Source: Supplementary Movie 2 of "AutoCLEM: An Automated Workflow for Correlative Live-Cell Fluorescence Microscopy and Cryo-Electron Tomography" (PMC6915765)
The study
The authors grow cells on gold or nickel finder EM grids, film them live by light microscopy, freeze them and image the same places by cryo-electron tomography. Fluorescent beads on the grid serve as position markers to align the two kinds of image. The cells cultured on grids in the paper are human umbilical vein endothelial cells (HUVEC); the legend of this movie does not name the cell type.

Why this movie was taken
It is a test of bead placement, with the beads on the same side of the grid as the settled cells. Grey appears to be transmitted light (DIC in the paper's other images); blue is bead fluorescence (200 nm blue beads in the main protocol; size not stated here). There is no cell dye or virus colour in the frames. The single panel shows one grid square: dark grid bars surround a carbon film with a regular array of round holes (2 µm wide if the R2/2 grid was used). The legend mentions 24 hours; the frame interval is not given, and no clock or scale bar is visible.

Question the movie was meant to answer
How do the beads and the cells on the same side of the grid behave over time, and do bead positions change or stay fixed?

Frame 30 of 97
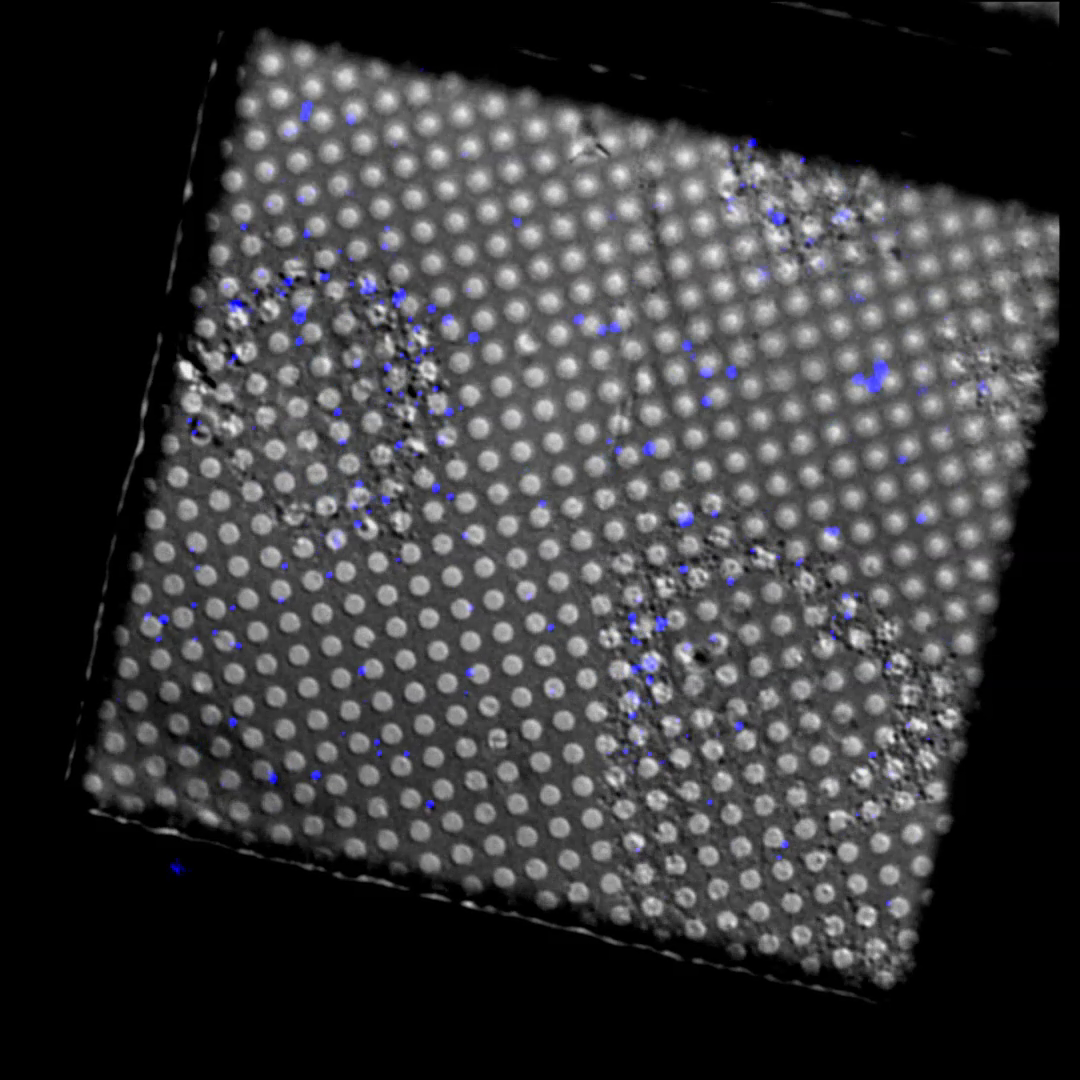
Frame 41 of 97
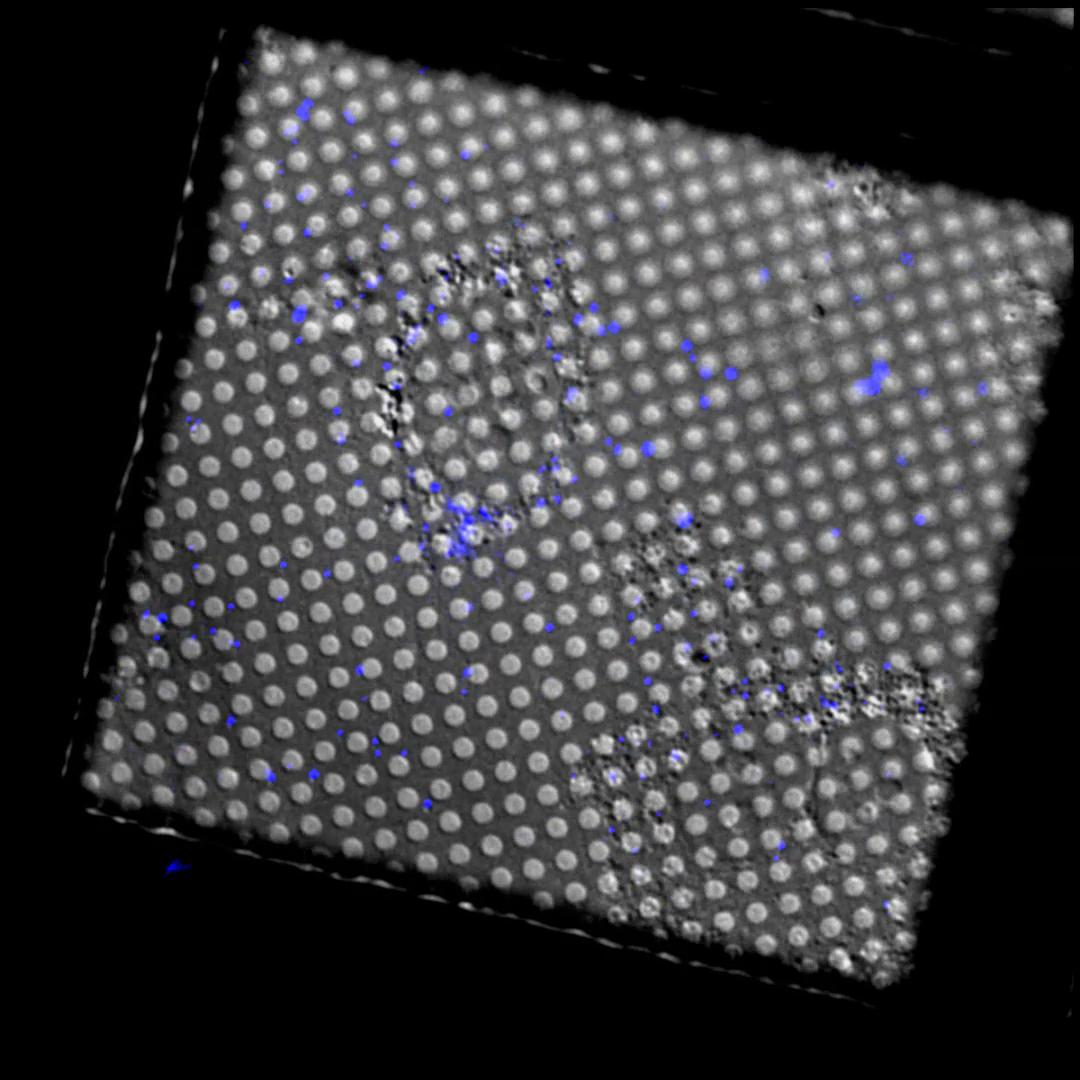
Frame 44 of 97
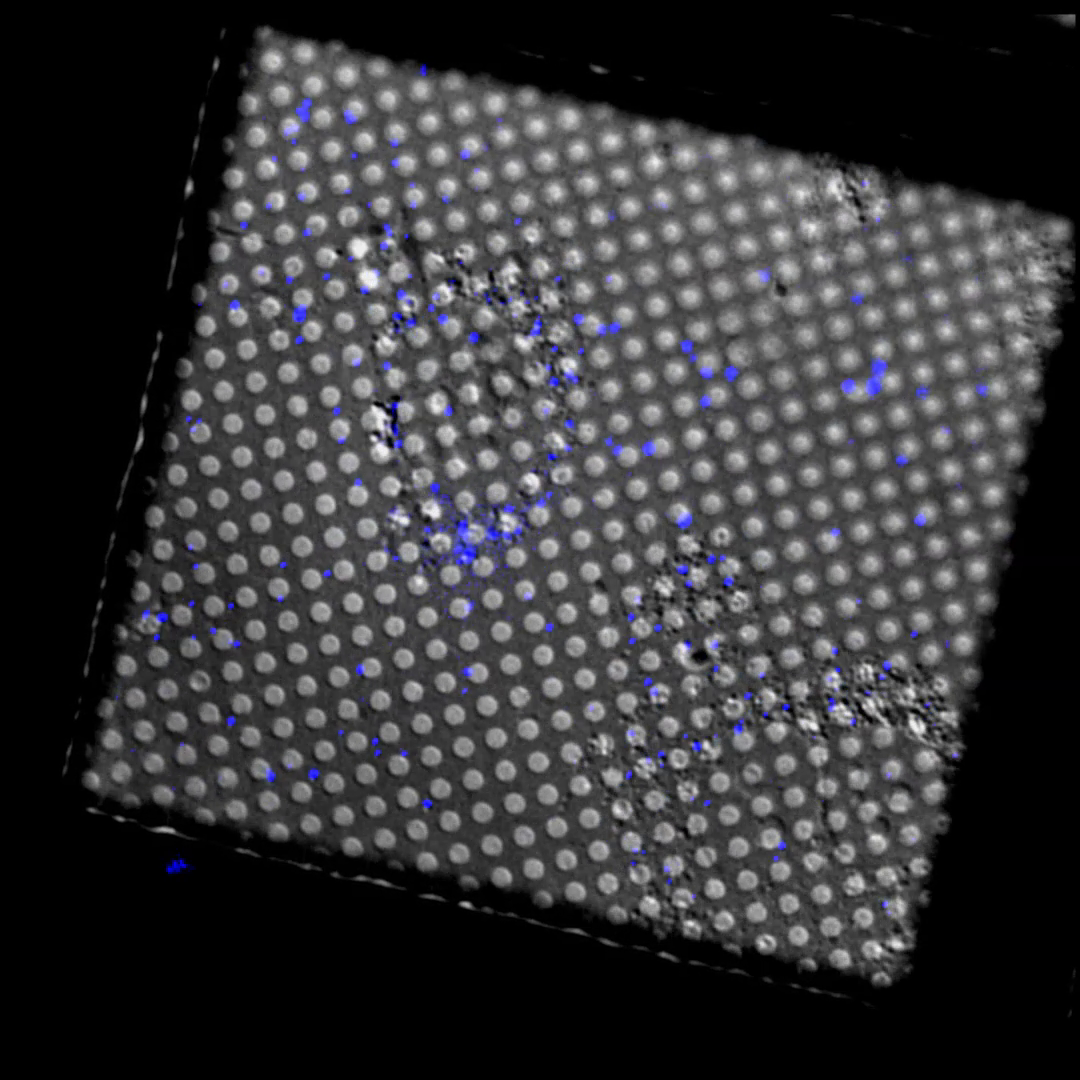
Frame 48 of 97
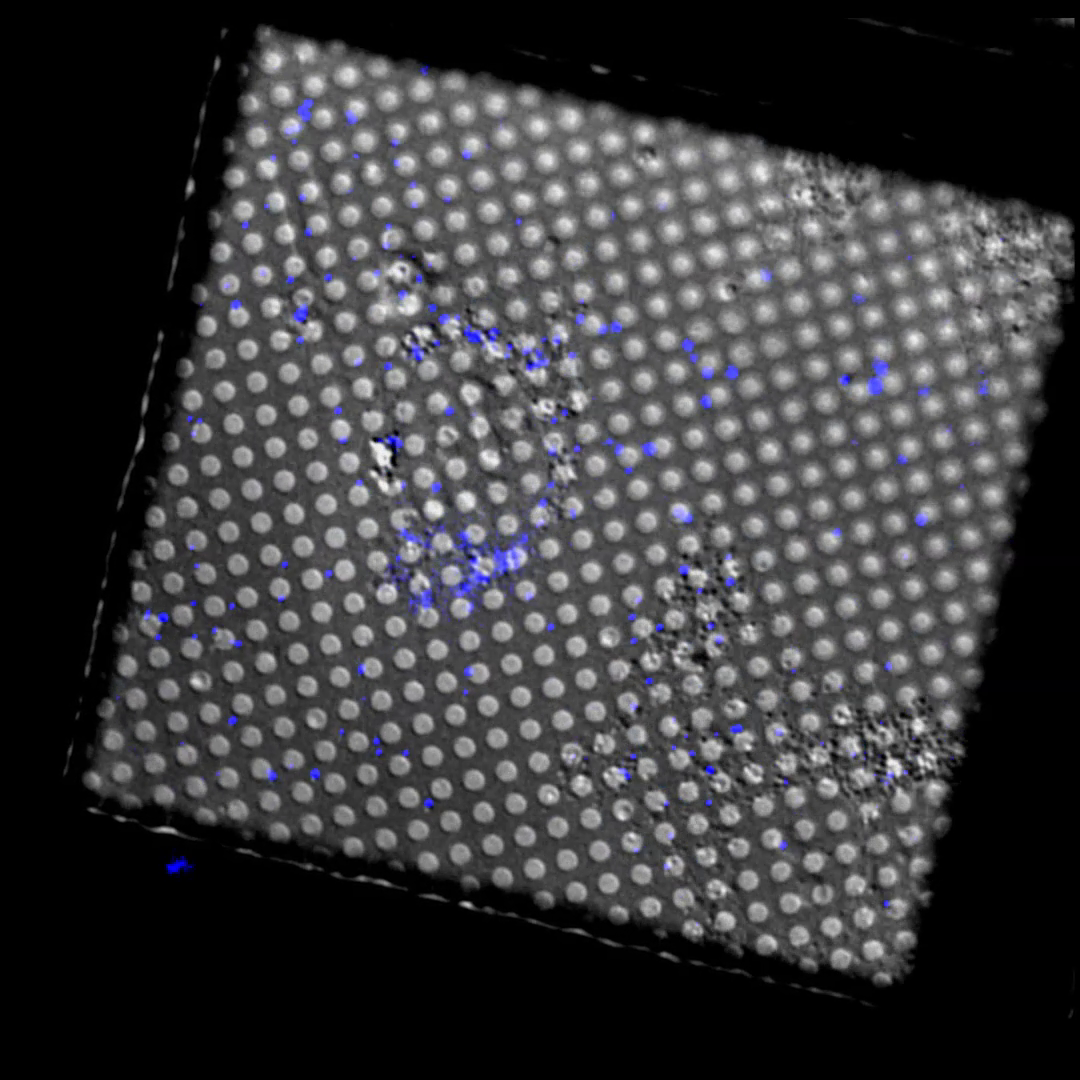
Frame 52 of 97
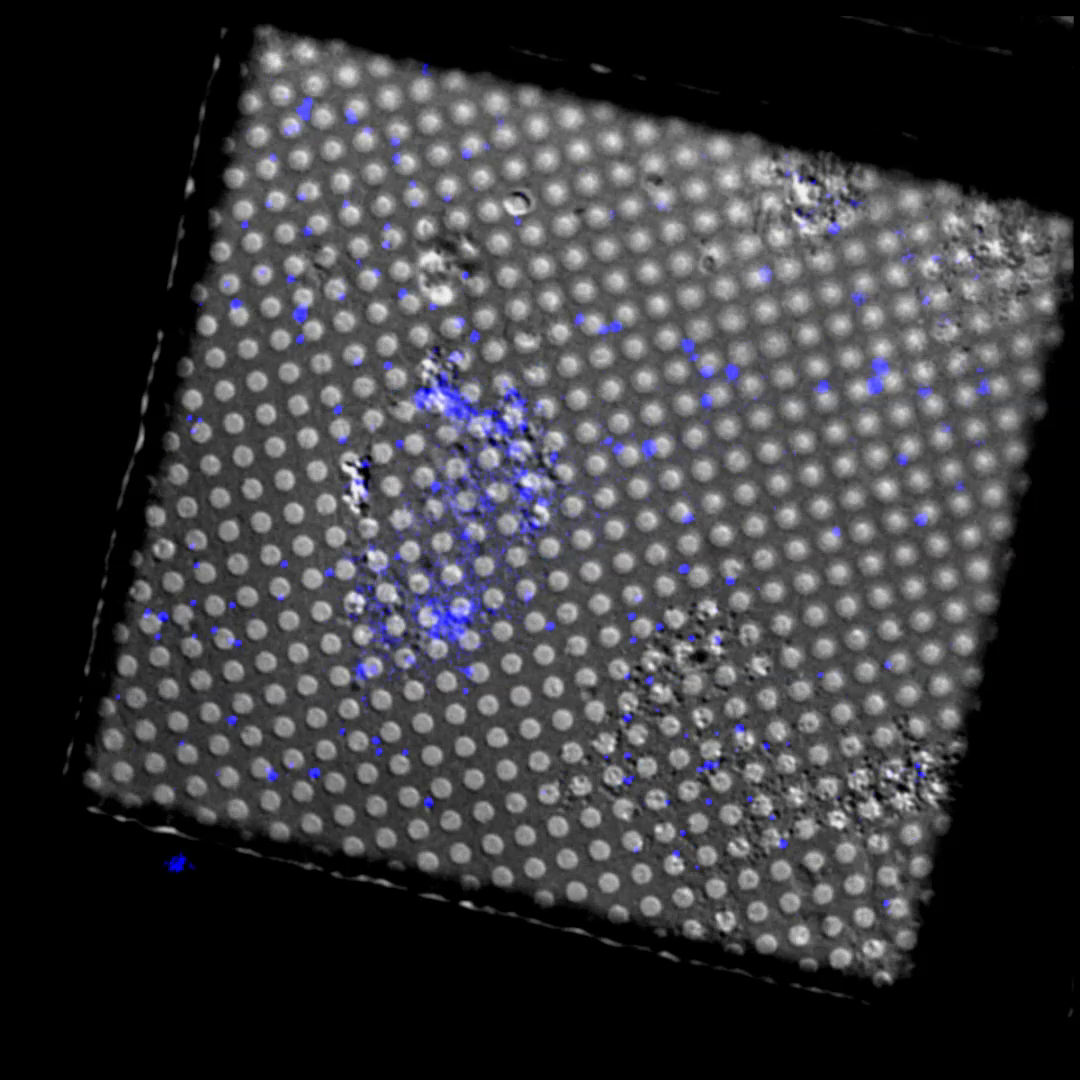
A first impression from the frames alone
The square may be covered by very large, thin cells, so the moving rings are organelle zones shifting inside them. Frames: two cells show a smooth zone ringed by granules with no resolved outer cell edge. Loose beads drift and vacuole-like bodies travel on film that looks bare. Granular areas appear and leave without a visible leading edge. Inference: lamellae may extend far beyond the granules, so some apparent arrivals and departures could be perinuclear regions moving within spread cells. This would change what counts as a bead no cell has touched and explain transport away from any visible cell body. The smooth zones look large for endothelial nuclei, which would suit unusually large, flat cells, but the scale depends on the assumed hole size.

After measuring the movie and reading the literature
A hidden thin margin crosses seemingly bare film
When the pattern of holes is removed by computer, film that looked empty shows faint moving lines that look like cell margins, one of them measured 20 to 40 micrometres from a grainy ring, so the rings are probably the thick centres of larger, thin cells, but no membrane dye was used to prove it.

The test that would settle this, a membrane dye, was not part of the movie. What follows is what transmitted light can support.

The reader suspected that ringed cells on bare-looking carbon are the centres of much larger, thin cells. In raw frames the bright holes hide faint relief. I modelled and subtracted the hole pattern; long margin-like lines then crossed the 'empty' film. One was measured. It exceeded row-shuffled nulls in 11 of 11 odd frames from 13 to 33, reappeared with an independent background, and was stronger than the best line in 4 of 4 control regions (median 5.5 against 1.8-3.0). Against it, the null is lenient, since it is also beaten in 5 of 6 later frames where tracking is erratic, and positional continuity was only moderately better than in the controls (13 of 20 steps against 5-10).

In matched rows the newcomer's ring stood 39 µm behind this margin at frame 23, about 23 µm at frames 27-29, and 11 µm at frame 33. Ring and margin moved equally fast in frames 27-29, and four frames are spoiled by a static feature. If both belong to one cell, its nucleus gained on its margin. But the line was there before the newcomer entered, and may be the top-right cell's edge. I rate these nearly equal. The margin also travels, so stationary cells with shifting contents is not the whole story.

Both smooth zones examined look like nuclei: two round bodies of about 15 µm in the large cell, one larger folded body in the newcomer. The large zone therefore does not imply a giant nucleus.

Coverage of the square remains unmeasured. My texture map failed its positive control. Beads do not decide it: 74 of 125 early sites persisted, 66 of them with granules passing over, so a bead left in place is not evidence of bare film; distant bead drifts were small and ambiguous.

The source paper prints the general point: HUVEC periphery is too thin for DIC to show the boundary. Its dyed squares show broad sheets around small centres, and also dye-free film. Fig. S3 shows this very square unmarked. Movie 1 agrees weakly. Overlapping HUVEC lamellipodia (PMC4320108) and nuclei moving relative to cell edges (PMC4079688) are known.

Verdict: observation partly confirmed, since at least one outer margin can be resolved; interpretation partly supported. It is a new case of a known kind, useful as a warning that 'untouched' beads cannot be identified here from DIC alone.

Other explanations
1. The margin belongs to a neighbour (the top-right cell) that the newcomer approaches by ordinary migration. For: the line is nearly upright at x about 500 from frames 13-19, before the newcomer enters; it travels; the newcomer and top-right zones lie on either side. Against: nothing decisive. 45% for this margin.
2. Subtraction, focus or drift artefact. For: hole residue in frames 5-12; lenient null. Against: two backgrounds agree, amplitude above 4 of 4 control regions, smooth motion, faintly visible in raw frame 30. 5%.
3. Rings are whole cells on bare film, the lines being debris or matrix. Against: nucleus-like bodies fill 2 of 2 rings; dyed sheets in Figs 2, 3 and 5A reach well past the centres. 5%.
4. Smooth zones are giant nuclei. Rejected for the large cell (two bodies of about 15 µm: binucleate, or two close cells); possible for the newcomer.

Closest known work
Nearest opened: PMC6915765 (keyword passages and figures). Same: HUVEC periphery too thin for DIC to show its boundary. Left as new: only the recovery of a margin in Movie 2 and its changing distance from a ring.
PMC4320108 (opened, passages): lamellipodia of confluent HUVEC transiently overlap neighbours; differs: glass, fluorescent markers.
PMC3675542 (opened, passages): DIC segmentation of endothelial coverage loses part of each cell because some pixels match the substrate; differs: no hole array.
PMC4079688 (opened; correction to PMC3972233, abstract only): glioma nuclei move relative to cell edges; differs: cell type, patterned lines.
PMC9120458, PMC8043254 (search abstracts only): nuclear positioning relative to the leading edge.

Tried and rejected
1. Frame-to-frame texture correlation as a coverage map: failed its positive control; visible granules gave 0.04, 'bare' film 0.19-0.38, following hole and focus residue. No coverage measurement survives.
2. Bead loss: 51 of 125 sites failed the persistence test at some point, 20 with granules more than 5 µm away, but many were dim, in defocused frames or returned. Inconclusive.
3. Bead drift: 8 short tracks, 3-5 µm net, more than 4 µm from granules; identities uncertain. Does not show a hidden cell, and gives no support to long transport on bare film.
4. Plain median subtraction: replaced by the local fit.
5. Margin tracking after frame 33: erratic; not used.
6. The earlier speed ratio (27 against 10 px/frame) used different rows and a ring trace touching a static feature at x about 525; replaced by the same-row figures of a check.

